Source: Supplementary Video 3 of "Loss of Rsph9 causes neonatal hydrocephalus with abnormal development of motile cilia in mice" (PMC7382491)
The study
The authors use CRISPR-Cas9 to disrupt Rsph9, which encodes a radial spoke head protein of motile "9 + 2" cilia, in mice. They examine the brain, cerebrospinal fluid flow and the motile cilia of ependymal cells, the ciliated cells lining the brain ventricles.

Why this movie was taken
It is the wild-type reference for the top-view recordings, to be compared with a matching movie from Rsph9 knockout mice. It shows bundles of ependymal cilia seen from above in a live 200 µm-thick brain slice including the ventromedial wall of the lateral ventricle, from a postnatal day 7 wild-type mouse. Single greyscale panel, 40× objective, high-speed CMOS camera; no fluorescent marker is mentioned. Captured at 380 frames per second and played back at 18 frames per second; 181 frames in the file, no clock printed. The frames were cropped to a region of interest and registered to the first image to correct in-plane drift. Scale bar 5 µm.

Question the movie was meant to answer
How do bundles of ependymal cilia move when seen from above in a wild-type mouse?

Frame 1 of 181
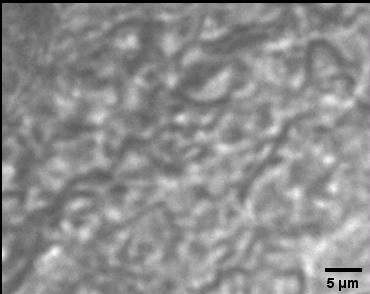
Ependymal cells form the epithelium that lines the lateral ventricle, and we are looking down on their apical surface. Each mature cell carries a bundle of motile 9 + 2 cilia. In each cilium, dynein arms slide the outer doublet microtubules past one another. Radial spokes, whose heads include Rsph9, link the doublets to the central pair and help regulate which dyneins pull and when. In mice lacking another spoke-head protein, Rsph4a, ependymal cilia lose the planar stroke of normal animals and move irregularly, with rotation and waviness [PMC7147805]. A planar stroke, aligned across cells, pushes cerebrospinal fluid in one direction, so this wild-type recording sets the normal pattern against which the knockout can be judged.

At postnatal day 7 the ependyma is still maturing, so neighbouring cells may differ in how ciliated and aligned they are. The unlabelled tissue shows a crowded surface about 50 µm across, where refractive differences outline curved, probably cellular, borders. Small bright spots and short streaks lie among them, including a cluster within a rounded area in the close-up; these could be cilia seen nearly end-on or obliquely, or granules beneath. One still cannot show beating. The clip holds just under half a second of frames, enough for several beats at the 22 to 34 per second measured in other mouse ependyma [PMC9178357].

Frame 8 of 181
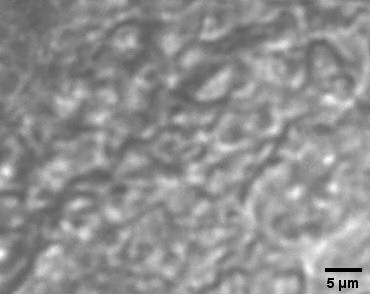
The cilia have had only about 18 ms, a fraction of a beat at typical ependymal frequencies, and the surface shows a local, partial change rather than a recognisable stroke. The cell borders, the large lens-shaped structure and most bright spots hold their places. Between them, fine texture reorganises: the short parallel streaks below the large rounded cell on the right fade and rearrange, the darker patches along that cell's lower side become more distinct, and the small streaks near the centre shift in pattern. This is what cilia shafts would do as dynein-driven bending tilts them and carries them through the focal plane, although individual shafts cannot be traced, so neither stroke direction nor planarity can be read yet.

The spots clustered in the rounded area that I suggested might be cilia stay fixed here, which makes granules or other structures anchored in the cell more likely, though immotile or pausing cilia are not excluded.

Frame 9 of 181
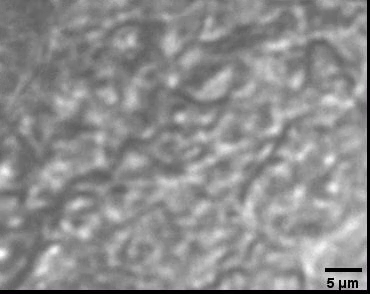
The ciliated surface has moved well into another part of its beat, because the recording skips a moment between these two frames and they are not true neighbours in time. The tissue's unregistered position jumps by about 0.7 µm, and the large rounded cell on the right changes as much as it would over four or five consecutive frames, so at least 10 ms has probably been lost.

In that cell, the bright arc along its upper-left border, whole until now, is broken by a dark gap. Small bright streaks sharpen near the upper border, a pale patch appears toward the lower left, and the dark patches along the lower side redistribute. The lens-shaped structure and main borders stay aligned after registration, so dynein-driven shafts sweeping over this cell or through the focal plane are the probable cause, not tissue drift.

Two bright spots in this cell stay put, as anchored granules would, but a third changes shape and shifts by a few tenths of a micrometre, so my earlier description of all the clustered spots as fixed was too broad. Two frames cannot show a return stroke, so beat direction and planarity remain open.

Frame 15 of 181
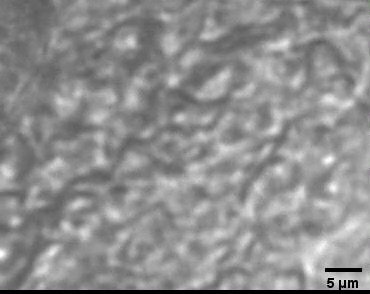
The cilia over the large rounded cell on the right are probably partway through one phase of their beat, because its surface texture changes progressively over these 16 ms instead of flickering at random. Early on, the compact bright spot near the middle of the cell broadens into a pale wedge toward the lower left, which then persists. The short streaks near the upper border merge into an arc, then fade. Shafts tilting together as dyneins bend them could produce this, but no single shaft can be followed and no return stroke is evident, so planarity remains unresolved.

The lens-shaped structure and main cell borders barely change, so a field-wide focus shift is an unlikely explanation. One bright spot also stays steady, as an anchored granule might. The spot above it dims and flattens, then brightens again in an elongated form, so I was too quick to liken both to anchored granules; this one could be a cilium seen nearly end-on, or a granule beneath moving cilia.

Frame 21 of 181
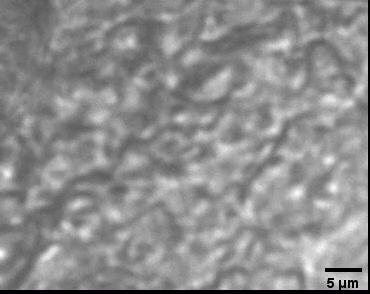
The cilia over the large rounded cell on the right probably pass into another phase of their beat, because the earlier change now reverses. Within about 8 ms the pale wedge contracts from its lower left into a compact bright spot at mid-cell, much as it looked before it spread. That spot then holds for roughly another 8 ms, so the change is quick and then slow. Over the same first 8 ms the dark gap in the upper-left arc fills, and the arc stays joined, if beaded, to the end. Dark patches fade on the lower left as one sharpens near the upper border.

This is the first sign of a cycle: the arc broke and has rejoined, the spot spread and has contracted. Its length cannot be read yet, because the departure fell in a skipped moment. Dynein-driven shafts tilting away and back would explain it, as would cilia sweeping over a fixed bright structure. A rotating cilium would also return to its start, so planarity stays unproven. The two neighbouring spots and the lens-shaped structure stay put, which argues against a field-wide focus shift.

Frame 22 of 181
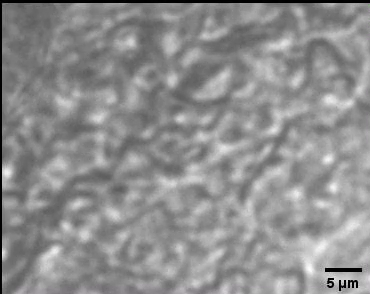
The recording skips a moment here, so the cilia appear to jump to a later part of their beat. The tissue's unregistered position shifts by about 1.1 µm between the two frames, several times more than in any other step so far except the one between frames 8 and 9, and the surface changes as much as it normally does over several frames. The lens-shaped structure, the hooked outline and the long border beside the cell keep the same sharpness and, once registered, the same place, so lost time explains the change better than focus does.

Within the large rounded cell on the right, the arc along its upper-left border is whole on both sides of the skip. The dark patches on its lower side sharpen and the parallel streaks below dissolve. The mid-cell spot dims and spreads leftward while its two neighbours hold, a local difference that shafts sweeping past would explain.

Times that span such a skip are too short as counted from frames. Beat period and planarity remain unresolved.

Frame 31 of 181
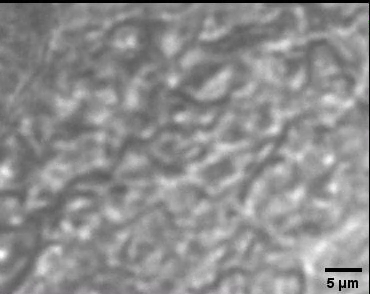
The cilia moved through another part of their beat over these 24 unbroken milliseconds, probably switching bundle state, because scattered patches of the surface reorganise on different schedules while nearby structures hold still. Over the large rounded cell on the right, the upper-left arc is whole for the first 5 ms, then splits and stays split. On the lower left, a bright elongated streak along a curved border shortens to a compact spot over the first 13 to 16 ms, then dims and opens into a pale arc. The ring of spots just above it barely changes, so whole-tissue motion cannot easily explain this. Dynein-driven shafts tilting across the border, or changing how it refracts light, could.

Between the lens-shaped structure and the large rounded cell, a dark lozenge edged by bright streaks becomes distinct only late. On the upper left, thin straight streaks roughly 5 µm long can be seen; these may be cilia lying nearly in the focal plane, the best candidates for shafts so far.

The lens-shaped structure and hooked outline keep their sharpness throughout, so focus change adds little. No streak makes a traceable sweep and return, leaving planarity unresolved.

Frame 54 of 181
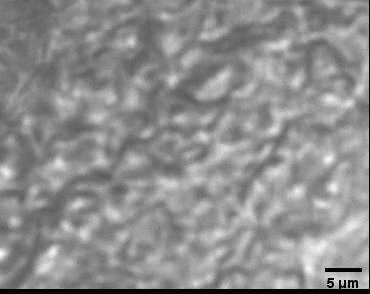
The cilia over the large rounded cell on the right probably pass through somewhat more than one beat across these frames, because the bright arc along its upper-left border alternates between two states. It is broken at the start, appears whole after a skipped moment about 8 ms in, splits again near 30 ms, and is whole once more by about 45 ms. The second split happens gradually within an unbroken stretch, so it is real motion and not a jump. The frames between the two rejoinings count as roughly 37 ms, but two skips of unknown length fall in this interval, so the real beat is longer than that.

Nearby, the dark lozenge edged by bright streaks dissolves within 10 recorded milliseconds and has not clearly re-formed, so it was a transient optical pattern, probably made by overlapping shafts, and not a fixed cell feature. The lens-shaped structure and the two steadier bright spots remain in place after drift correction, favouring local ciliary motion. No shaft path can be traced, so planar and rotating strokes remain indistinguishable.

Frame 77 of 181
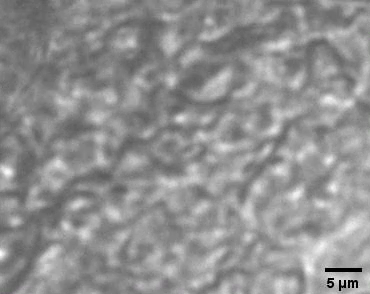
The cilia over the large rounded cell on the right probably complete about one more beat, because the bright arc along its upper-left border goes through its two states again. It is whole at the start and has been since before this interval, for about 30 ms in one unbroken stretch. It then breaks, rejoins near 34 ms and breaks again near 55 ms. At the last break the mid-cell spot is drawn out toward the lower left and the parallel streaks below have faded; those streaks are clear while the arc is whole.

The arc rejoins in mid-run, while the registration offset and distant borders barely change, favouring dynein-driven ciliary motion over tissue shift. The two breaks are about 40 ms apart as counted from frames, but the recording skips a moment twice, so this is only a lower limit. One unbroken whole-arc phase already takes about 30 ms, so beats as short as 30 to 40 ms would leave little time for the broken phase.

The patterns seem to alternate between two states, as back-and-forth bending would, but rotating cilia could look the same, so planarity stays unproven.

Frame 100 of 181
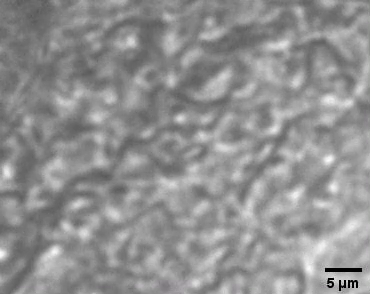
The cilia over the large rounded cell go through probably about one more beat, and its length can now be judged. The arc stays broken until about 21 ms, completing a broken phase of about 26 ms in one unbroken stretch. It then rejoins, and splits again near 40 ms. Together with the whole-arc phase of about 30 ms seen earlier, this makes a beat of some 55 to 60 ms, or roughly 17 to 18 per second.

The mid-cell spot follows along: it stays bright for about 10 ms, shrinks and dims near 21 ms as a dark patch appears on its upper left, is a paler bar after a skipped moment near 29 ms and is bright again by 39 ms. By 50 ms it is drawn out toward the lower left, much as at the start. The parallel streaks below the cell are clearest at about 32 to 39 ms, while the arc is whole, then fade.

The spot dims and recovers nearly in place while its neighbours stay bright. Dynein-driven shafts repeatedly passing over a fixed structure, or one cilium tilting in and out of an end-on view, could do this. No path is traceable, so planarity remains unproven.

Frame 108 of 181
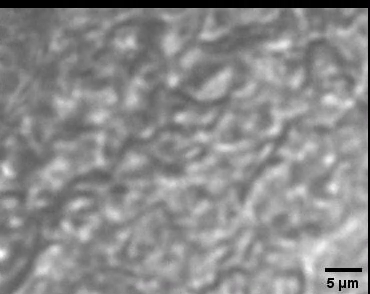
The cilia over the large rounded cell are found in the opposite half of their beat after a skipped moment at the start, and then change more slowly. The upper-left arc, broken before the skip, is whole after it. A pale loop roughly 5 µm across surrounds a dark centre in the lower half of the cell, with a dark band along its lower-left edge. It may have formed gradually during the lost time, so its sudden appearance says nothing about speed. Its loss is real: both loop and band largely fade over the next 5 ms. Curved shafts crossing the focal plane as dyneins bend them could outline such a loop, but it is a momentary pattern, not a traced path, so it is not evidence of rotation. The arc then stays continuous while dark patches gather along the lower side over the last 8 ms.

The mid-cell spot dims, becomes a pale blob and ends as a lobed bar, so a single end-on cilium now looks less likely than overlapping shafts. Its lower neighbour stays steady. Distant borders keep their sharpness, so a focus change is unlikely to have made the loop. Planarity remains open.

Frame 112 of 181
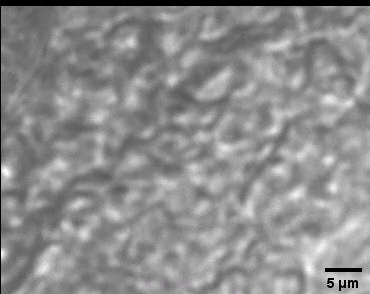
The cilia over the large rounded cell probably enter the next phase of their beat, because within about 10 ms, without a break in the recording, the cell returns to a combination seen before. The bright arc along its upper-left border, continuous at first, thins and then splits into an upper spot and a lower streak. The lobed mid-cell bar brightens and lengthens toward the lower left. The rounded dark patch in the lower half gives way to oblique pale and dark bands, roughly parallel to that bar. Most of this happens in the middle 5 ms; the last step mainly sharpens the bands.

Shafts tilting together as dyneins bend them would give such shared alignment, a hint of coordination within the bundle. The same pairing of broken arc and drawn-out spot appeared at earlier breaks, which supports a recurring beat state.

The lower of the two neighbouring spots holds, while the upper one dims and then recovers in place, as if shafts pass over it too. Distant borders do not sharpen, so focus is not the cause. Alignment at one moment is not a stroke path, so planarity remains unproven.

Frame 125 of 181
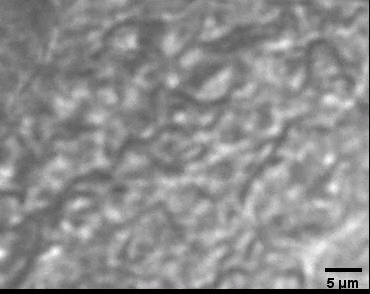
The cilia over the large rounded cell probably move from the broken-arc half of their beat into the whole-arc half, so this interval holds about half a beat. The bright arc along its upper-left border is split at the start, joins by about 13 ms and extends around the lower-left edge. It thins a little later but stays joined to the end, some 20 ms of it without a break in the recording.

The mid-cell spot does not simply mirror the arc: it is drawn out and bright while the arc is split, compact as the arc joins, then dims to a faint patch while the arc stays whole. Shafts in different phases or at different depths may contribute.

Toward the lens-shaped structure, a dark lozenge edged by bright streaks partly re-forms, so this pattern can recur, as repeated overlap of shafts could produce. The lens itself holds steady, favouring local motion. Planarity remains open.

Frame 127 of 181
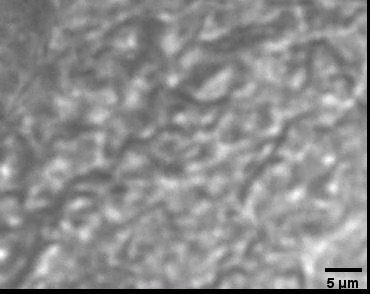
The cilia over the large rounded cell are found in the broken-arc half of their beat at the end of this interval, but the switch itself was not recorded. The surface alters little in the first 2.6 ms, when the arc is still joined. The recording then skips a moment, and on the far side the arc is split, the faint mid-cell patch is a bright oblique bar, the dark patch on the lower left has faded, and the parallel streaks below have largely dissolved. The two sites changed within the same lost time, so these frames cannot say which moved first.

Far from this cell, a bright spot by the lower-left border is now a longer streak while the lens-shaped structure holds steady, so ciliary motion is likely there too. That both distant sites differ after one skip, while fixed structures do not, fits dynein-driven beating across more than one cell. No stroke path is visible, so planarity remains open.

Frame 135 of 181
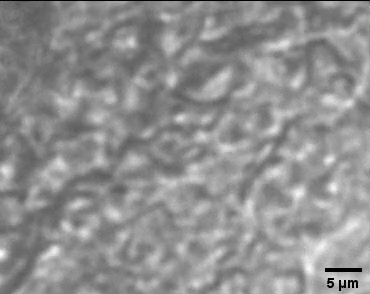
The cilia over the large rounded cell probably hold the broken-arc state and then switch quickly into the next phase of their beat. For about 16 ms the upper-left arc stays in two pieces while the mid-cell bar remains bright. In the last 5 ms the pieces rejoin. Meanwhile a dark patch deepens between the arc and the mid-cell spot, and the oblique bar contracts and grows a thin tail toward the lower side of the cell. The tail, curving along the patch's edge by the end, could be a shaft bending as its dyneins slide the doublets, but it cannot be followed back to a base. A slow hold followed by a fast change resembles the uneven pace of a ciliary beat, though overlapping shafts could also give it.

Far away, the streak by the lower-left border shortens to a compact spot, as it did early in the recording, so that site probably cycles too.

The two neighbouring spots and the lens-shaped structure hold, and no time is skipped in this stretch, so tissue jumps do not explain these changes. The tail shows no return stroke, leaving planarity open.

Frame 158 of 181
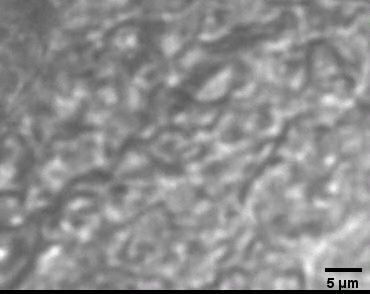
The cilia over the large rounded cell probably complete about one beat across these frames, and the sequence repeats in order. At the start the mid-cell spot is bright and the upper-left arc whole. By 10 ms the spot has faded to a pale patch, and a dark band with clear parallel streaks lies along the cell's lower-left border. Near 20 ms the arc splits and stays split for at least 25 ms, while the spot returns, first as an oblique bar, then bright and compact. After a skipped moment the arc is whole again, with the pale spot, dark band and streaks soon back.

Matching states lie about 40 to 47 ms apart as counted from frames, but two skips fall between them, so the real beat is longer; a split phase of at least 25 ms and a whole phase of about 30 ms fit the roughly 17 to 18 per second read earlier. The matching states occur at different registration offsets, which favours dynein-driven beating over tissue shift. The last state is less faithful in its streaks, so shafts may not all keep phase. The curved tail vanished without a traceable return, leaving planarity open.

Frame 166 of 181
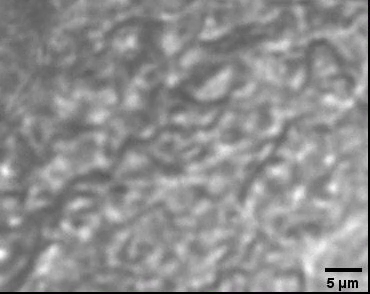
The cilia over the large rounded cell probably move through the broken-arc phase again. The upper-left arc is whole at the start and thins into an upper spot and a lower streak by about 8 ms. The pale mid-cell spot then becomes an oblique bar, brightening and lengthening toward the lower left until about 18 ms. The recording skips a moment before the last frame, where the spot is compact and bright. The parallel streaks below persist past mid-interval and have largely dissolved after the skip. Here the arc changes a few milliseconds before the bar, as would arise if dynein-driven bending reaches different shafts at slightly different times, but one sequence cannot establish a lag.

The compact bright state last appeared before the skip in the previous interval, so the time between its appearances cannot be taken as one beat.

The bar repeatedly lengthens along a similar oblique axis. Shafts swinging in one plane would give this, but so would any pattern drawn out along one direction, and no shaft is traced out and back, so rotation is not excluded.

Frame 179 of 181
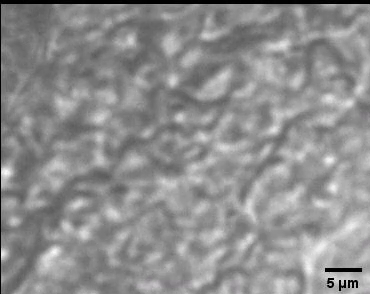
The cilia over the large rounded cell probably leave the broken-arc phase early in these 34 ms and spend the rest in the whole-arc phase. The two pieces of the upper-left arc rejoin within about 5 to 10 ms and then stay joined for over 25 ms in one unbroken stretch, as in the earlier long whole phase. The mid-cell spot stays bright until about 24 ms, then dims quickly to a pale patch by 29 ms. The arc thus leads the spot by some 20 ms here, much more than last time, so the delay between them is not fixed and need not be a wave passing through the bundle.

A skipped moment precedes the last frame, where a pale wedge spreads toward the lower left beside a dark band with clear streaks; how it formed was not recorded.

Thin straight streaks, possibly shafts, are visible on the upper left. The pale wedge follows the same oblique axis as before, which is compatible with a back-and-forth stroke, but no shaft was traced out and back, so these frames alone do not prove it.

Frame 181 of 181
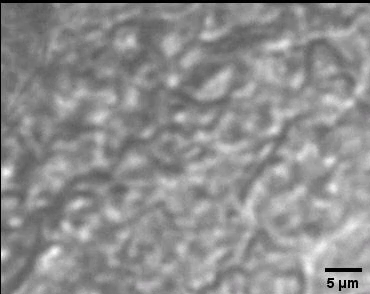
The cilia over the large rounded cell probably keep moving into the next beat phase, and within about 5 ms they leave a pale curved line along the cell's lower-left and lower edge, faint at first and then clear. Inside it a dark centre gains a pale surround, while outside it the parallel streaks give way to one longer streak running down from the arc. The arc itself thins below its upper end, starting to split again.

A similar line along this margin came and went in several earlier beats, so it is a recurring state and not the one-off pattern I implied. Because it follows the cell margin, it may be a border uncovered as shafts tilt away, or curved shafts themselves. The lower neighbouring spot and the lens-shaped structure hold, favouring local motion.

Overall, this wild-type cell alternates between two states about ten times, at roughly 17 to 18 beats per second once the skipped moments are allowed for. One spot repeatedly lengthens along an oblique axis. That is compatible with a planar stroke, but I could trace no shaft out and back.

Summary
Ependymal cells line the lateral ventricle and carry bundles of motile cilia. Dyneins slide the doublet microtubules in each cilium, and radial spokes help pattern their activity so that bending becomes a stroke that can move cerebrospinal fluid. None of these molecules is visible here.

The tissue framework stayed in place and in focus while patches of its surface changed within milliseconds, probably as ciliary shafts tilted and crossed the focal plane. The recording itself skips a moment about every 13 frames (roughly every 34 ms), so only changes inside these unbroken stretches can be timed. The clearest site was the large rounded cell on the right. The bright arc on its border switched between whole and broken about ten times. One whole phase lasted about 30 ms and one broken phase about 26 ms within unbroken stretches, giving a beat of some 55 to 60 ms. Its mid-cell spot spread, contracted, dimmed and returned with the same rhythm. A pale line along the cell margin also came and went. A lozenge-shaped patch toward the lens-shaped structure and a streak by the lower-left border cycled at a similar rate.

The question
The movie answers the question partly. The wild-type surface shows fast, local, recurring changes that are best explained by beating cilia, at roughly 15 to 19 beats per second. Rates of 25 to 33 per second do not fit the unbroken stretches. The estimate lies between values reported for wild-type mouse ependyma at room temperature, about 11 per second (cited in PMC3555703) and about 22 [PMC9178357]. Frames 48 to 60 and 74 to 85 show the two phases best. The authors describe this recording as an orderly planar beat, and other work finds planar ependymal strokes in rat and mouse [PMC3555703, PMC7147805]. Here the mid-cell spot does lengthen repeatedly along one oblique axis, which is compatible with a planar stroke. However, motion around it had no strong preferred direction, the knockout movie was no less directional by the same measure, and I could trace no shaft out and back. These frames alone do not exclude rotation. They also do not show effective-stroke direction or fluid flow.

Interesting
First, the rhythm looks regular: the same states recur at even multiples of about 18 recorded frames, and the irregular return times of 30 to 60 ms come from the skipped moments. At postnatal day 7 these cilia may therefore already keep a steady beat. Confidence is moderate. Time-stamped recordings without skips, at several ages, would test it.

Second, several patches tens of micrometres apart cycle at nearly the same rate. Neighbouring cells may share a beat frequency through hydrodynamic coupling, or simply have similar cilia in the same conditions. Confidence is low to moderate. Phase maps from longer recordings, with viscosity varied, would distinguish these.

Third, activity is patchy: these sites change strongly while the lens-shaped structure and hooked outline barely do. Neighbouring cells may differ in ciliation, or their cilia may lie out of focus. Confidence is moderate for the patchiness and low for its cause. Imaging beating first, then staining the same cells for acetylated tubulin, basal bodies and cell borders, would help.

